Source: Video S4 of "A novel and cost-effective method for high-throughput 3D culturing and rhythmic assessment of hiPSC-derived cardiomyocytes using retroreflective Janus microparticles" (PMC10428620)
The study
The authors grow cardiomyocytes derived from human induced pluripotent stem cells as flat layers or as 3D spheroids on two kinds of culture plate, and test retroreflective Janus microparticles (RJPs) as optical probes of the cells' rhythm.

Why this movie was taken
It is the raw recording, before particle-tracking analysis, for spheroids in AggreWell 400 plates, whose microwells are reverse-pyramid-shaped. No drug is mentioned for this movie. RJPs are 1.5 µm silica particles with a metal-coated half carrying anti-connexin 43 antibody, meant to bind the cell surface; they reflect white light back to the camera. There is no fluorescent marker; colours are those of the camera image. Single panel. The methods give about 8 days of culture, a 20× objective and 1 min recordings at 10 frames per second; whether this 212-frame file keeps that timing is unsure. No clock or scale bar is visible.

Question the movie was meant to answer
Do the reflective particles on the spheroid change in position or brightness over time, and if so, is there any regular pattern?

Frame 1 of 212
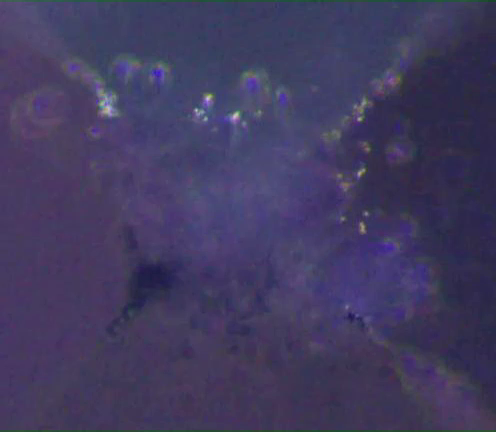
A spheroid of human stem-cell-derived cardiomyocytes sits at the bottom of a pyramid-shaped microwell, its body a hazy mass where the well's sloping edges converge. In such tissue, each spontaneous action potential lets calcium in through L-type channels, which triggers further release from the sarcoplasmic reticulum. Calcium binding to troponin then lets myosin pull on actin, and reuptake into the reticulum relaxes the cell. Gap junctions, largely connexin 43, pass the depolarisation between neighbours, so a well-coupled spheroid contracts as one unit.

The particles carry antibody to connexin 43 and should ride on the surface cells. A contraction would shift them, and could also tilt or defocus their reflective caps and so change their brightness; regular repeats would report the beat.

At this moment the reflective particles lie singly and in clumps around part of the spheroid's margin, with few over its centre. Some line the well's edges, so they may rest on plastic rather than on cells and could serve as still references. The blurred round bodies nearby are probably loose cells or out-of-focus particles, and the lumpy mass against one flank may be a smaller aggregate. One frame cannot show whether the tissue is contracted, relaxed or beating at all.

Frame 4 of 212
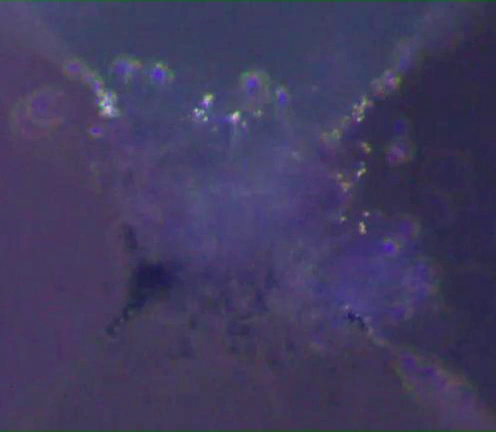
The spheroid shows no contraction that can be made out over these four frames. The particles along its margin keep their spacing from one another and from those lining the well's edges, and their brightness holds, including two faint specks beside the marginal clumps that stay visible in all four frames. The spheroid's outline and the dark gap at its flank also stay put, while the slight change in texture over its hazy centre is no more than compression could produce.

If the file keeps 10 frames per second, this is only about 0.3 s. Other spheroids of stem-cell-derived cardiomyocytes beat spontaneously at 0.33 to 1.26 per second (PMC12900431), so the cells could simply be between beats, with calcium low and few cross-bridges pulling. A quiescent spheroid, particles resting on plastic, or shortening too small to resolve here would look the same. For now, the stillness gives a baseline for judging later movement.

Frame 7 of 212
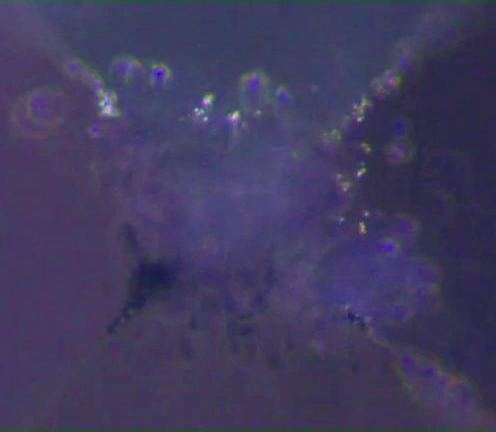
The spheroid twitches at frames 5 and 6. A bright clump at its margin and a small particle group beside it jump together along the margin and slightly inward, by less than 2% of the spheroid's width. A single particle further round moves toward the body, only part-way at frame 5 and fully at frame 6. A rounded body on the margin also dips inward and the dark gap at the far flank shifts toward the centre, so several sides of the tissue draw in. The particles on the well's edges and a pair near the single particle hold still, so drift of the whole view cannot explain it. Calcium-triggered myosin pulling, then relaxation as calcium is pumped back, would produce such a reversal, and the 0.2 to 0.3 s at 10 frames per second would fit.

The two faint specks beside the marginal clumps vanish during the shift and begin to return at frame 7, so the surface may be tilting or leaving focus. A larger clump beside the bright one moves far less, so it is probably only loosely tied to contracting tissue. One excursion shows no rhythm yet.

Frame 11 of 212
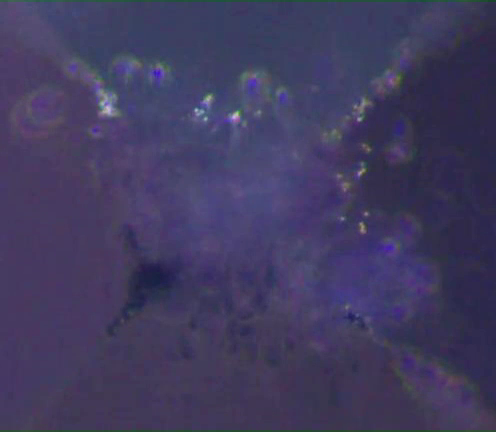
The spheroid finishes relaxing and then rests. At frame 7 the bright clump is already back, while the single particle further along the margin is still slightly inward; it completes its outward return by about frame 9, and the dark gap at the far flank is home by about frame 10. The markers then keep their resting spacing to frame 11. The particles along the well's edges and the pair near the single particle do not move.

This fits cross-bridges releasing as calcium returns to the sarcoplasmic reticulum, with the stretched tissue recoiling last. A fast return followed by a small slow remainder is common in relaxing muscle, though passive settling of the soft surface could add to it.

The two faint specks beside the clumps brighten again over the same frames, as expected if the surface is regaining its resting tilt or focus. A soft patch on the tissue also fades slightly, and nothing yet ties it to the beat. With only one twitch seen, no rhythm can be claimed.

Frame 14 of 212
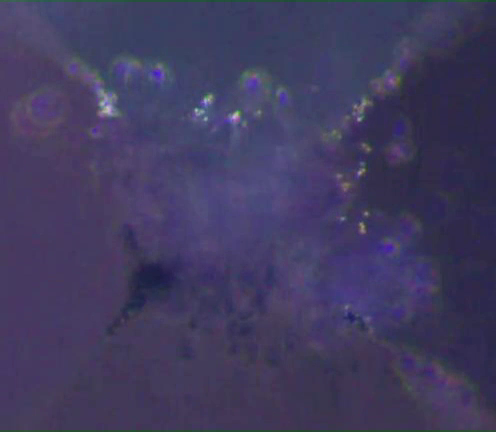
The spheroid shows no contraction over these frames and sits in its relaxed state. The particle groups on its margin keep their spacing from one another and from those lining the well's edges, with no repeat of the reversing shift seen at frames 5 and 6. The markers are where they were before that twitch, so the tissue kept no shortening from it.

If the file keeps 10 frames per second, the margin has now rested for about 0.5 s since frame 9. Calcium should be low and few cross-bridges attached, while any spontaneously active cells drift back toward threshold; none of this is visible directly. The soft texture over the spheroid's centre and the halo of a round body at its margin change at frame 13, but the texture of the empty well does too, so compression is the likely cause. The two faint specks beside the marginal clumps are bright again. The cells could be between beats, or the first twitch could have been isolated.

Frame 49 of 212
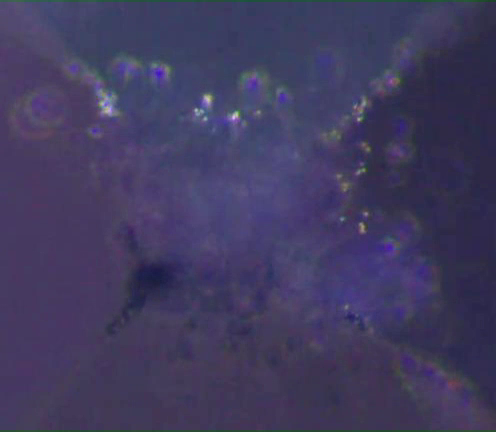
The spheroid is beating. It twitches three more times, at frames 18 to 19, 32 to 33 and 45 to 46, each about 13 to 14 frames after the one before, or about 1.3 s if the file runs at 10 frames per second. Each time, the bright clump on its margin and the small group beside it shift together along the margin and slightly inward. The single particle further round then moves toward the body, lagging the clump by roughly half a frame. The nearby lower pair and the particles on the well's edges hold still, so the whole view did not move. By frame 47 these particles are nearly back, and at frame 49 they sit almost where they did at frame 14. Brief shortening, then relaxation, fits a beat with no lasting change in shape.

The two faint specks beside the clumps all but disappear at each twitch and then return, and the bright clump dims by about a fifth, so brightness follows the beat at those sites. Tilting or defocus of the moving surface is the likely reason, though motion blur and compression could deepen the dips.

A blurred round body above the spheroid fades into view in place, probably a loose cell nearing focus.

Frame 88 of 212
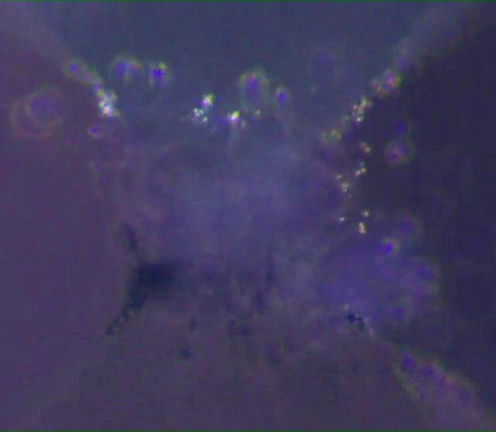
The spheroid is still beating, and the beat is regular. It twitches at frames 58 to 59, 71 to 73 and 85 to 86, again 13 to 14 frames apart. The bright marginal clump and its small companion shift together along the margin, and the single particle further round moves toward the body. All are back, or nearly so, by frame 88, while the lower pair and the well-edge particles hold still.

Seven twitches have now come at nearly equal spacing, averaging about 13.3 frames, or 1.3 s if the file runs at 10 frames per second. That is within the range reported for other spheroids of these cells, 0.33 to 1.26 beats per second (PMC12900431).

A repeatable direction suggests the same cells shorten as calcium rises, then relax as it is pumped back. Between beats the margin matches frame 49, so the cells show no lasting shortening. Position reports every twitch. Brightness does so at some sites: the two faint specks beside the clumps nearly vanish and the bright clump dims each time, while the lower pair holds steady.

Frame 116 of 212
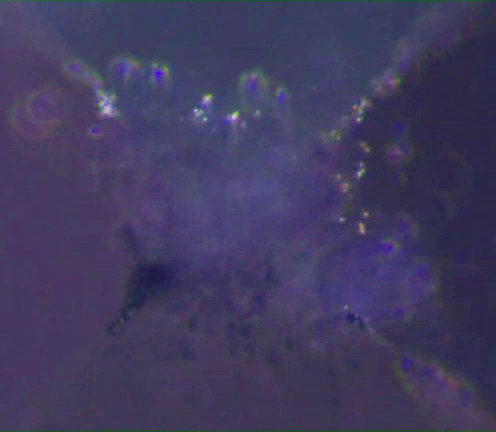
The spheroid keeps its rhythm, with twitches at frames 98 to 99 and 112 to 113, still 13 to 14 frames apart, or about 1.3 s at 10 frames per second. The marginal clump shifts as far as before, is farthest at frame 112, and by frame 114 is nearly back. None shows from 103 to 111. Regular firing probably comes from spontaneously depolarising cells, with gap junctions spreading the signal. The response is not confined to one stretch of margin: at each beat the dark gap at the far flank also shifts slightly toward the centre, so much of the spheroid probably shortens, although the still particles show that not every site follows.

The two faint specks beside the clumps again vanish during the shift and return, one within two or three frames and the other more slowly. The moving surface probably tilts or defocuses those particles, so their brightness follows the beat.

Between beats the margin matches frame 88, which suggests relaxation remains complete. The blurred round body above has faded, probably drifting out of focus.

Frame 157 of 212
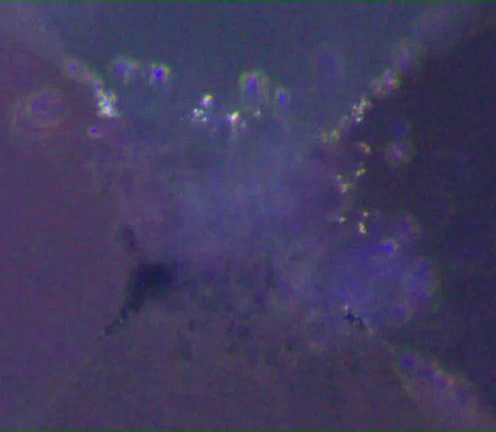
The spheroid is still beating at the same pace, with twitches at frames 125 to 127, 139 to 141 and 152 to 154. In the last, the bright clump shifts first, at frames 152 and 153, and the single particle on the margin is nearer the body at 153 and 154 and nearly back at 155. The single particle stays bright throughout. The lower pair and the well-edge particles hold still. None is evident from frame 144 to 151. The intervals are again 13 to 14 frames, so the pacemaking cells probably fire steadily.

Between beats, the margin at frame 157 matches frame 116, so the tissue shows no lasting shortening and calcium is presumably cleared fully each time. The clump leading the single particle, as in earlier beats, could mean that activation spreads across the tissue, or that one region pulls the other passively. The faint specks beside the clumps dim again at each beat, while a small clump higher on the margin brightens and dims with no relation to it, so that one particle group is not reporting contraction. The blurred round body above is visible again, so it had probably only left focus.

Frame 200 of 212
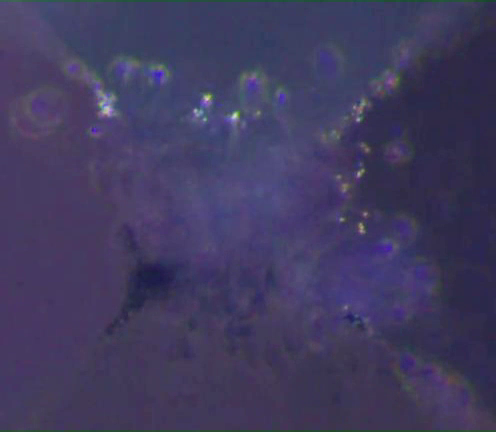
The spheroid is still beating, with no sign of the tissue tiring or staying shortened. It twitches at frames 166 to 168, 180 to 181 and 194 to 195. In the last, the single particle on its margin again moves slightly toward the body, keeping its brightness, and is nearly back by frame 196. It holds its place from 187 to 193 and from 197 to 200, apart from the last trace of its return, while the lower pair and the well-edge particles stay put throughout. A quick pull and prompt recovery fit a calcium-driven twitch followed by reuptake and cross-bridge release.

These intervals run at about 13.6 to 13.9 frames, slightly longer than the 13.4 averaged before. The pacemaking cells may have slowed slightly, but the change is under half a frame and may be normal variation. The faint specks beside the clumps still fade with each beat, and the bright clump dims less than it did early on.

Between beats, the marginal particles sit close to where they did at frame 157, so relaxation probably remains complete. The round body above is sharper, as is the smaller aggregate's lumpy outline, probably a change in focus rather than growth.

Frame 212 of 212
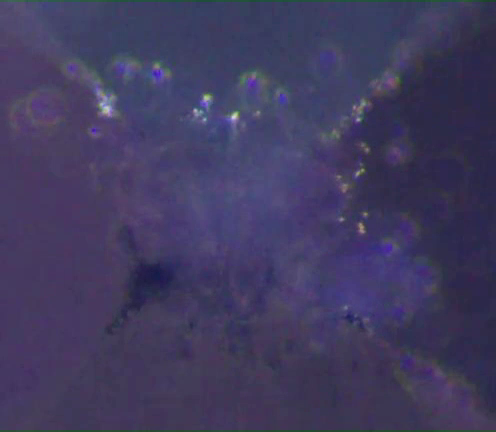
The spheroid beats once more before the movie ends, and this twitch follows the last by a single interval of about 13 frames. At frames 207 and 208 the bright marginal clump and its small companion shift together along the margin, while the single particle further round moves toward the body, reaching its inner position at 208. All are back, or nearly so, by frame 210, and the lower pair and well-edge particles hold still. Markers at separate places moving in the same order at every beat suggest coupled cells, though passive pulling through the tissue could link them too.

From the first twitch at frames 5 to 6, fifteen intervals average 13.5 frames, about 1.35 s or 45 beats per minute at 10 frames per second. The possible slowing I raised at frame 200 remains too small to separate from normal variation.

The single particle dims briefly as it starts to move at frame 207 and is visible again at 208, which could be motion blur. The faint specks beside the clumps fade as in earlier beats. Position is the stronger report of rhythm, and brightness supports it only at some sites. By frame 212 the margin is back at its resting position, with no lasting shortening.

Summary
The spheroid beats spontaneously and steadily throughout. In such tissue, pacemaking cells depolarise, and gap junctions pass the signal to neighbours. Calcium entry and release then let myosin shorten the cells, and calcium reuptake relaxes them. None of these molecular steps is visible here; the movie shows their mechanical result through particles riding on the margin.

The bright marginal clump shifts and returns 16 times, near frames 5, 18, 32, 45, 59, 72, 85, 98, 112, 126, 139, 153, 166, 180, 194 and 207. Intervals range from 13 to 14 frames and average 13.5, about 1.35 s or 45 beats per minute if the file runs at 10 frames per second. That rate lies within the 0.33 to 1.26 beats per second reported for other spheroids of these cells (PMC12900431).

At each beat the clump moves by less than 2% of the spheroid's width, along the margin and slightly inward. The single particle further round moves toward the body, and the dark gap at the far flank shifts slightly toward the centre. The main displacement lasts about two frames, followed by a small slow remainder over several more. Full return each time argues against lasting contraction.

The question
Yes, both position and brightness change regularly, but brightness does so only at some sites. Particles on the moving margin shift and return at nearly equal intervals in all 16 beats. Particles on the well's edges and the lower pair hold still, so stage movement is unlikely.

In brightness, two faint specks beside the marginal clumps lose most of their signal at every beat, and the bright clump dims by about 17% on average, even when followed as it moves. Tilted caps or defocus would explain this, though motion blur and compression may exaggerate the loss from faint particles. The single particle shows only a brief dip of about 15%, usually as it starts to move. The lower pair and the well-edge particles show no beat-linked dimming. The rate in seconds depends on unconfirmed file timing.

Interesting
1. The clump leads the single particle by about half a frame in all 16 beats, roughly 0.06 s at nominal timing. Activation may spread slowly from near the clump, or the first region to shorten may drag the other. I am confident of the order but not its cause. High-speed voltage or calcium imaging with particle tracking would separate these.

2. Motion differs sharply between sites. The clump and single particle move most, the far flank and the larger clump much less, and the lower pair not at all. The lower pair may rest on plastic, or the nearby cells may be non-contracting or poorly coupled. Focal sections with calcium imaging would tell. Intervals may also lengthen, from about 13.3 frames in the first half to 13.6 in the second, but this is too small to claim; longer recordings at controlled temperature and light would test it.

3. Movement out and most of the way back takes about 0.2 s at nominal timing, close to the 0.26 s beat width measured in single cells of this type (PMC3356329). The slow remainder, about 0.3 to 0.5 s, is seen in position, and one faint speck is also slow to regain its brightness. It could be late relaxation or passive recoil. The two-part shape is fairly certain; its meaning is not. Faster tracking with verified timestamps, alongside calcium imaging, would resolve it.

